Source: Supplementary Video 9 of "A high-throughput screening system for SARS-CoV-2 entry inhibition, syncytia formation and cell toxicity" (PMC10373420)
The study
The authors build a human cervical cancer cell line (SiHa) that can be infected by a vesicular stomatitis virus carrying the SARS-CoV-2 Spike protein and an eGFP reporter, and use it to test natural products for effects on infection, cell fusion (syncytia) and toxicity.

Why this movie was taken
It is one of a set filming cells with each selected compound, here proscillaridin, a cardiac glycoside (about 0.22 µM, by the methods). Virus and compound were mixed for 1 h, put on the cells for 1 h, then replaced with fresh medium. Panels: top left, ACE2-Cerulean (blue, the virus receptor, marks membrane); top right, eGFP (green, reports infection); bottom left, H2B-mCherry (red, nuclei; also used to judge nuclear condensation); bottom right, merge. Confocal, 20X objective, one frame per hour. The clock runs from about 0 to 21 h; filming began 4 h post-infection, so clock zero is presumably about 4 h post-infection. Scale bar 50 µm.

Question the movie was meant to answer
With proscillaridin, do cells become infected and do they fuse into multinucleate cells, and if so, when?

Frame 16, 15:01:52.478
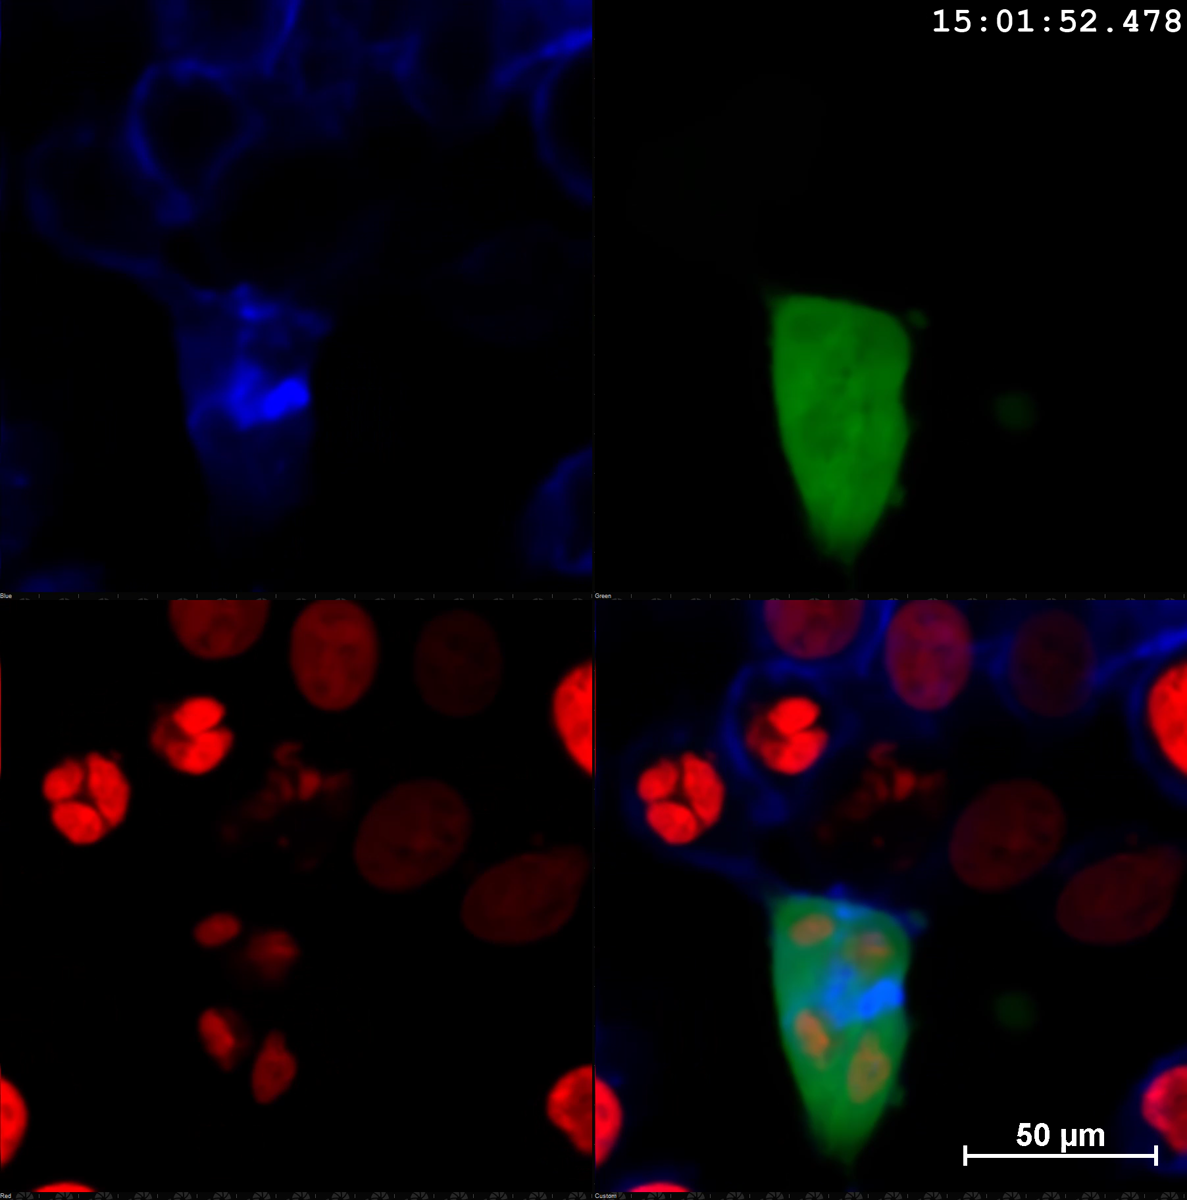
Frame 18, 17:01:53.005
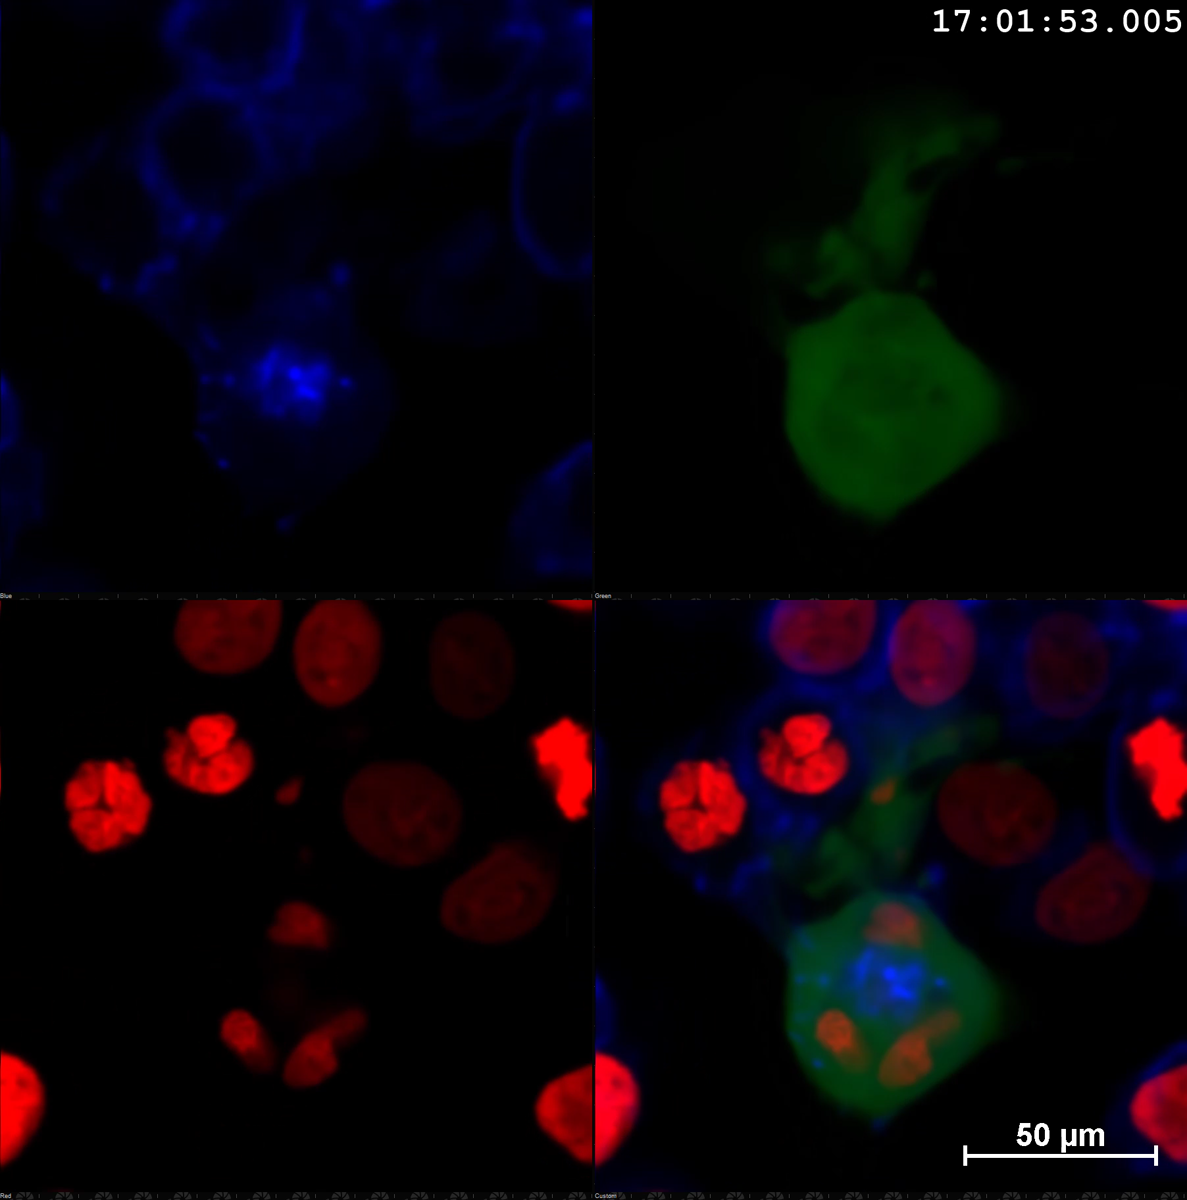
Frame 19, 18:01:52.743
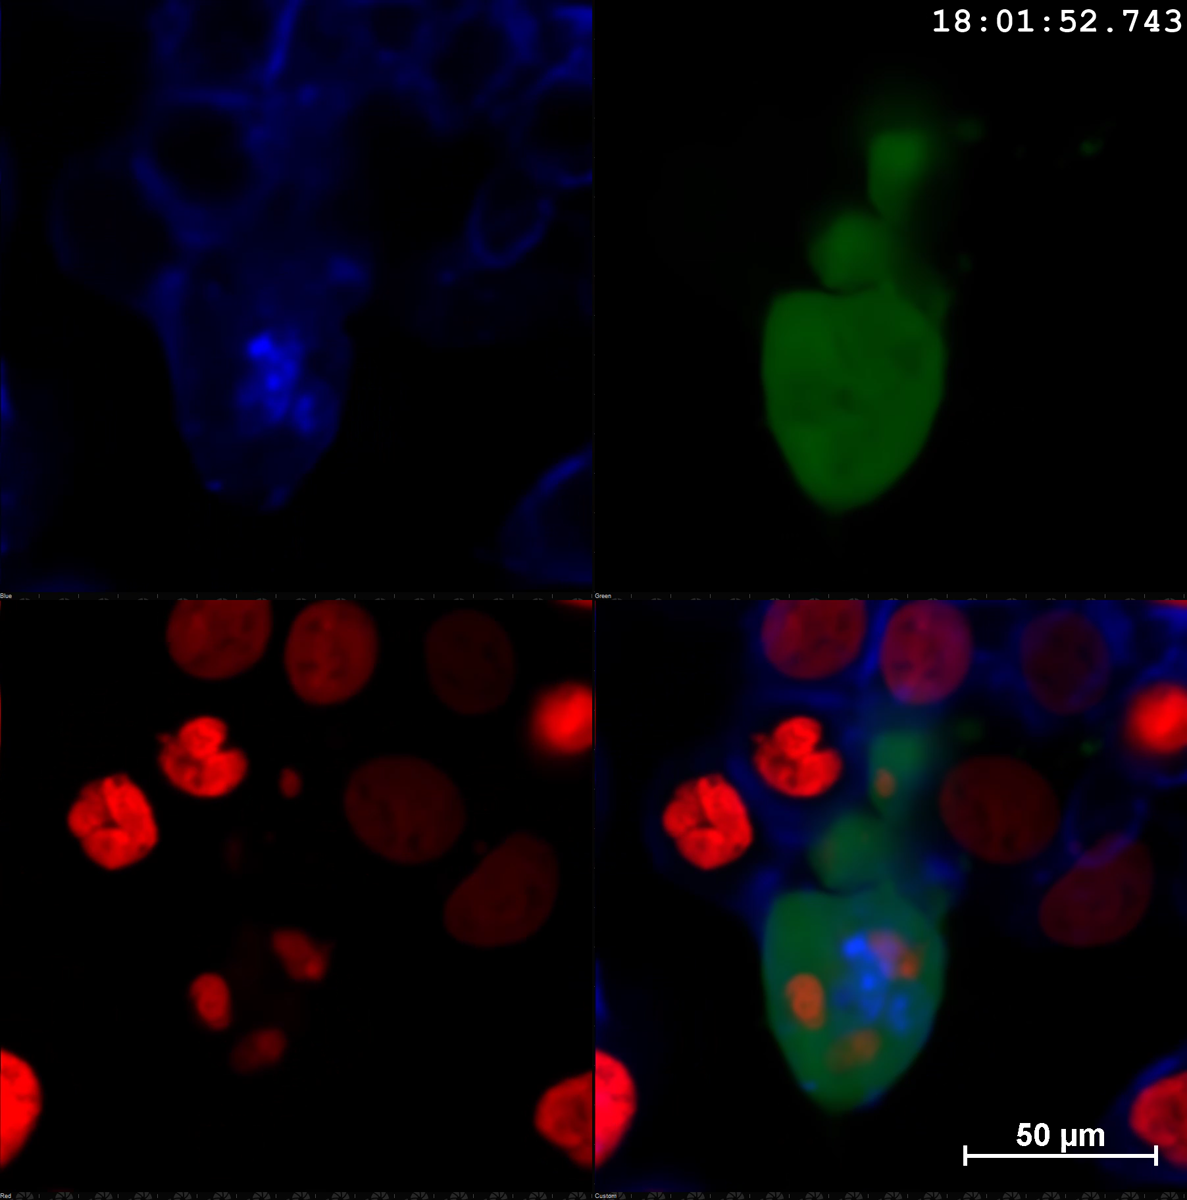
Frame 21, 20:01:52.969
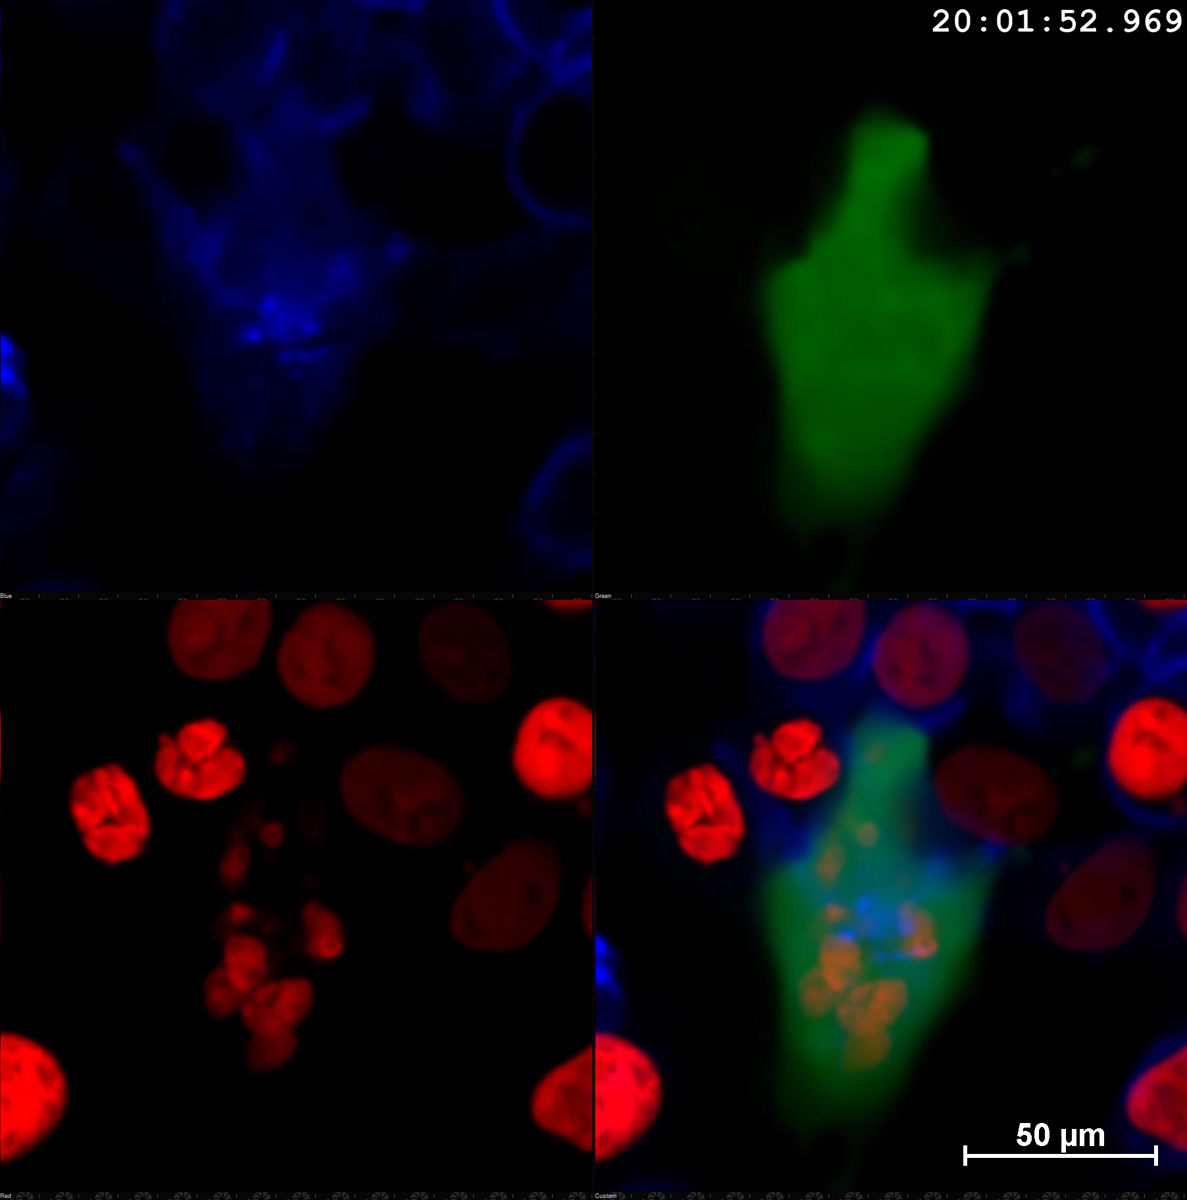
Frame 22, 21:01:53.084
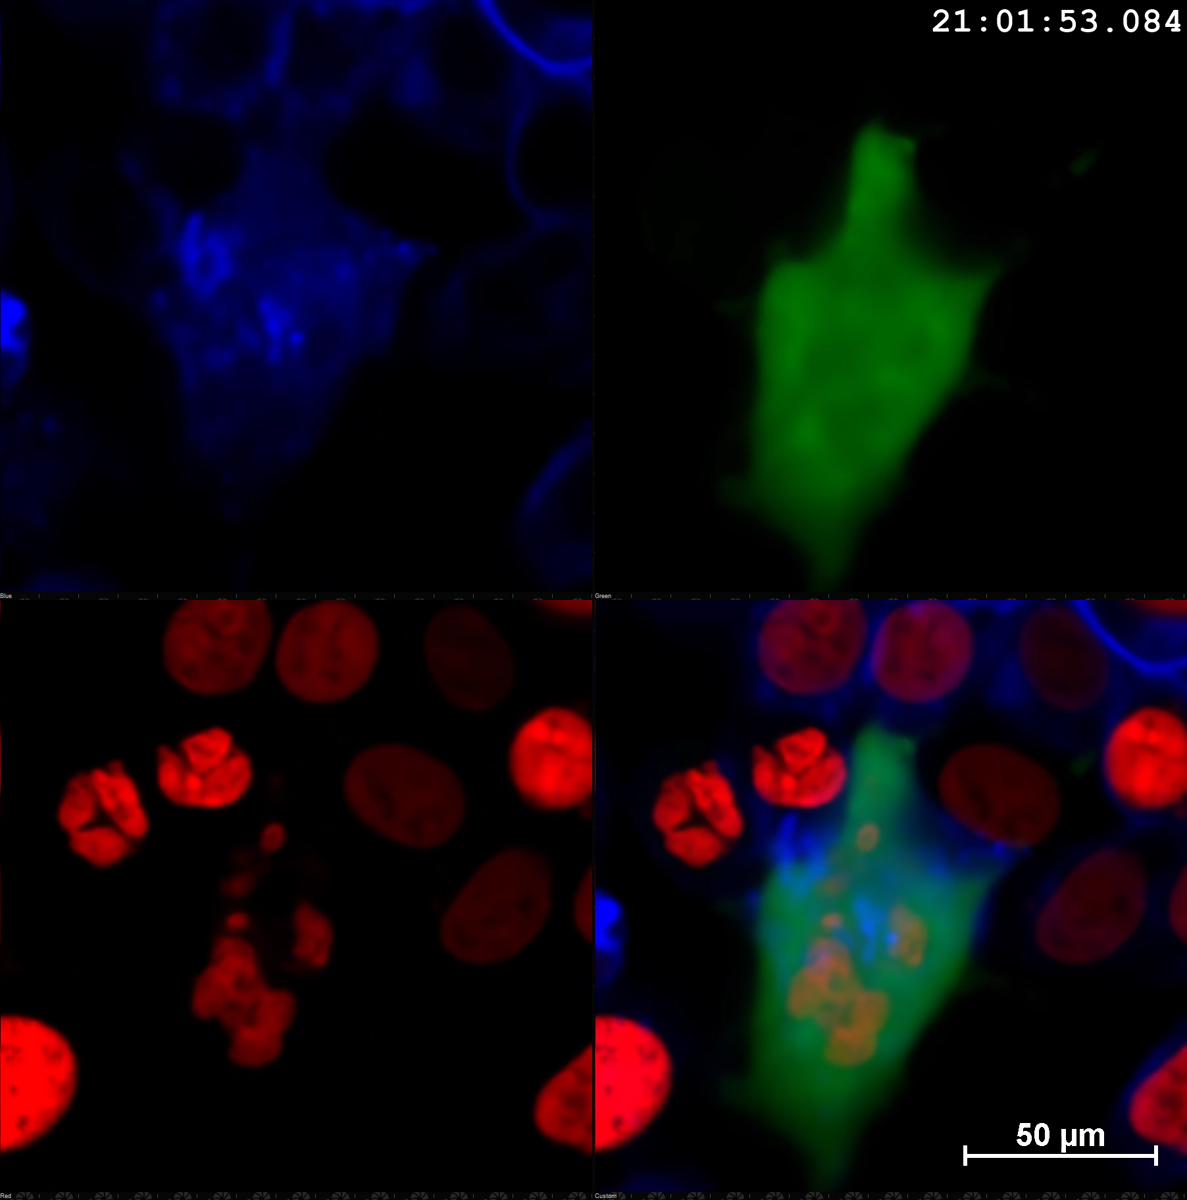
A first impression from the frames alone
Possible interphase-mitotic fusion in which the interphase state wins: no condensation of resident nuclei, and partner chromatin ends as small bodies. At frame 17 the partner still has scattered condensed chromosomes and the infected cell has smooth interphase-like nuclei. After eGFP enters the partner's territory (frame 18), the resident nuclei stay smooth and do not condense, the scattered chromosomes mostly disappear from view, and small rounded H2B bodies trail through the extension to frame 22. Classic cell-fusion work established that mitotic cytoplasm can force premature condensation of interphase chromatin. Its absence suggests either that the larger interphase cytoplasm diluted mitotic kinase activity and drove the partner out of mitosis, or that the partner had already slipped or died. The small bodies would then be micronuclei from unaligned chromosomes.

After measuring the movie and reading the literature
Fused cell's nuclei ignore a mitotic neighbour's chromosomes
In one fusion event, an infected multinucleate cell merged with a neighbour that had been stuck in cell division for about six hours; at hourly sampling its own nuclei showed no visible condensation, and most of the neighbour's scattered chromosomes left view, leaving small bodies.

The test that would settle this, which came first, mitotic exit or cytoplasmic mixing, cannot be run: both fall within one hour between frames 17 and 18, with no kinase, envelope or two-colour marker. What follows rests on one event in one movie.

A neighbour of the infected cell enters mitosis at frame 11 and still has scattered condensed chromosomes at frame 17, about six hours later. Its territory holds essentially no eGFP until frame 18, when eGFP arrives abruptly. At that step the infected cell's core brightness halves, the green area grows by about two thirds and total green falls only about 11%. Fusion is the best reading.

Afterwards the resident nuclei show no visible recondensation. Their texture is 0.07-0.12, as before, against 0.12-0.24 for mitotic chromatin, with slight overlap. This negative is limited: sampling is hourly, and these nuclei are small dense products of the infected cell's own abnormal mitosis, not clean interphase nuclei.

The small bodies are only partly traceable. Isolated specks lie in the partner in six of the seven mitotic frames, before any eGFP. One faint speck keeps its position and contrast across the mixing step, and a faint blob probably does. The bright body cannot be uniquely traced: its nearest predecessor is the main chromosome mass. All this makes the partner a likely source, but unaligned chromosomes are ordinary in a failing mitosis, so the specks do not show exit before fusion.

Nor is loss of the rest established. Red in the resident cluster jumps from 540k to 965k between frames 19 and 20 with steady sharpness, but the combined signal first dips and then exceeds its pre-fusion level, so chromatin may have joined the cluster or moved through the focal plane.

One comparison helps. In undrugged Video 2 a cell condensed through frame 25 has smoother bodies at frame 26 with no eGFP, and is fused at frame 27. Cells here can therefore leave mitosis just before fusing. None of the five movies repeats fusion with a still-condensed cell. I favour exit at or before fusion (about 40%), against its frame 17 mitotic texture of 0.195, over interphase dominance (25%) or mitotic death (22%).

The paper plots only syncytium onset and does not describe the event in the passages read. Drug alone causes little nuclear condensation near this dose. Premature condensation and its confusion with mitotic death are reviewed, and micronuclei in fixed spike syncytia are counted. What remains is a single live example with its cause unresolved.

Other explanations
1. Interphase-state dominance: cytoplasm of the infected cell drives the partner out of mitosis after mixing. FOR: partner still condensed one frame earlier; real dilution (eGFP core 99 to 51). AGAINST: no kinase or envelope marker; Video 2 exits before fusion; the resident cell is itself just post-mitotic, not a clean interphase cell. About 25%.
2. Death in mitosis, with a collapsing remnant fused or taken up. FOR: ragged strands and blebs at frames 18-19, no round partner cell left, combined red dips to 583k at frame 19. AGAINST: one continuous bright cytoplasm by frames 20-22 and red rises again. About 22%.
3. Infected cell extends into vacated space without fusion. FOR: irregular green shape. AGAINST: eGFP halves as area grows; a speck keeps its place and contrast as eGFP arrives. About 8%.
4. Focus or display artefact. FOR: single plane; red budget not conserved. AGAINST: edge sharpness and neighbour intensity steady. About 5%.
Compatible with any of these: brief premature condensation between frames, or condensation not resolvable in nuclei already this compact.

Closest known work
Nearest opened: PMC8530504. Fixed spike-ACE2 HeLa syncytia average about 4 micronuclei each, more than 93% of syncytia positive. Same: spike-driven syncytia with small DNA bodies. Differs: fixed cells, and no mitotic partner in the passages read. Left as new: one live example where a condensed mitotic neighbour enters such a syncytium; identity as micronuclei is unproven.
PMC2974731 (opened in passages): review stating that Johnson and Rao 1970 saw premature condensation when one fusing cell is mitotic, and that chromosome fragmentation in mitotic death is confused with it. Same: the expected outcome and the main confound. Differs: no spike syncytia in the passages read.
PMC5917154 (opened, abstract only): PCC as an assay.
PMC6274067, PMC7502055 (not opened; abstracts): mitotic slippage; live fate of micronuclei.
Recalled, unchecked lead: 1970s fusion work reporting nuclear envelopes around metaphase chromosomes when interphase cytoplasm predominates; not found in checks.

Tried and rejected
EGFP leak into the partner before frame 18: none lasting. Bleaching: neighbour means stable. Whole-mask cv as a condensation measure: overlaps (mitotic 0.22-0.47, resident 0.13-0.37), so high-pass texture was used with mitotic cells as positive control; it also overlaps slightly. Withdrawn after a linking test: that the bright trailing body is the round body seen at frame 17, since the nearest neighbour is the main mass. Withdrawn: specks as evidence of mitotic exit, since they occur throughout the mitosis. Withdrawn: that the red gain shows where the partner chromatin went, since the combined budget dips and then exceeds its starting value while green total also nearly doubles from frame 19 to 22. A drug-free fusion with a clearly condensed cell: not found.

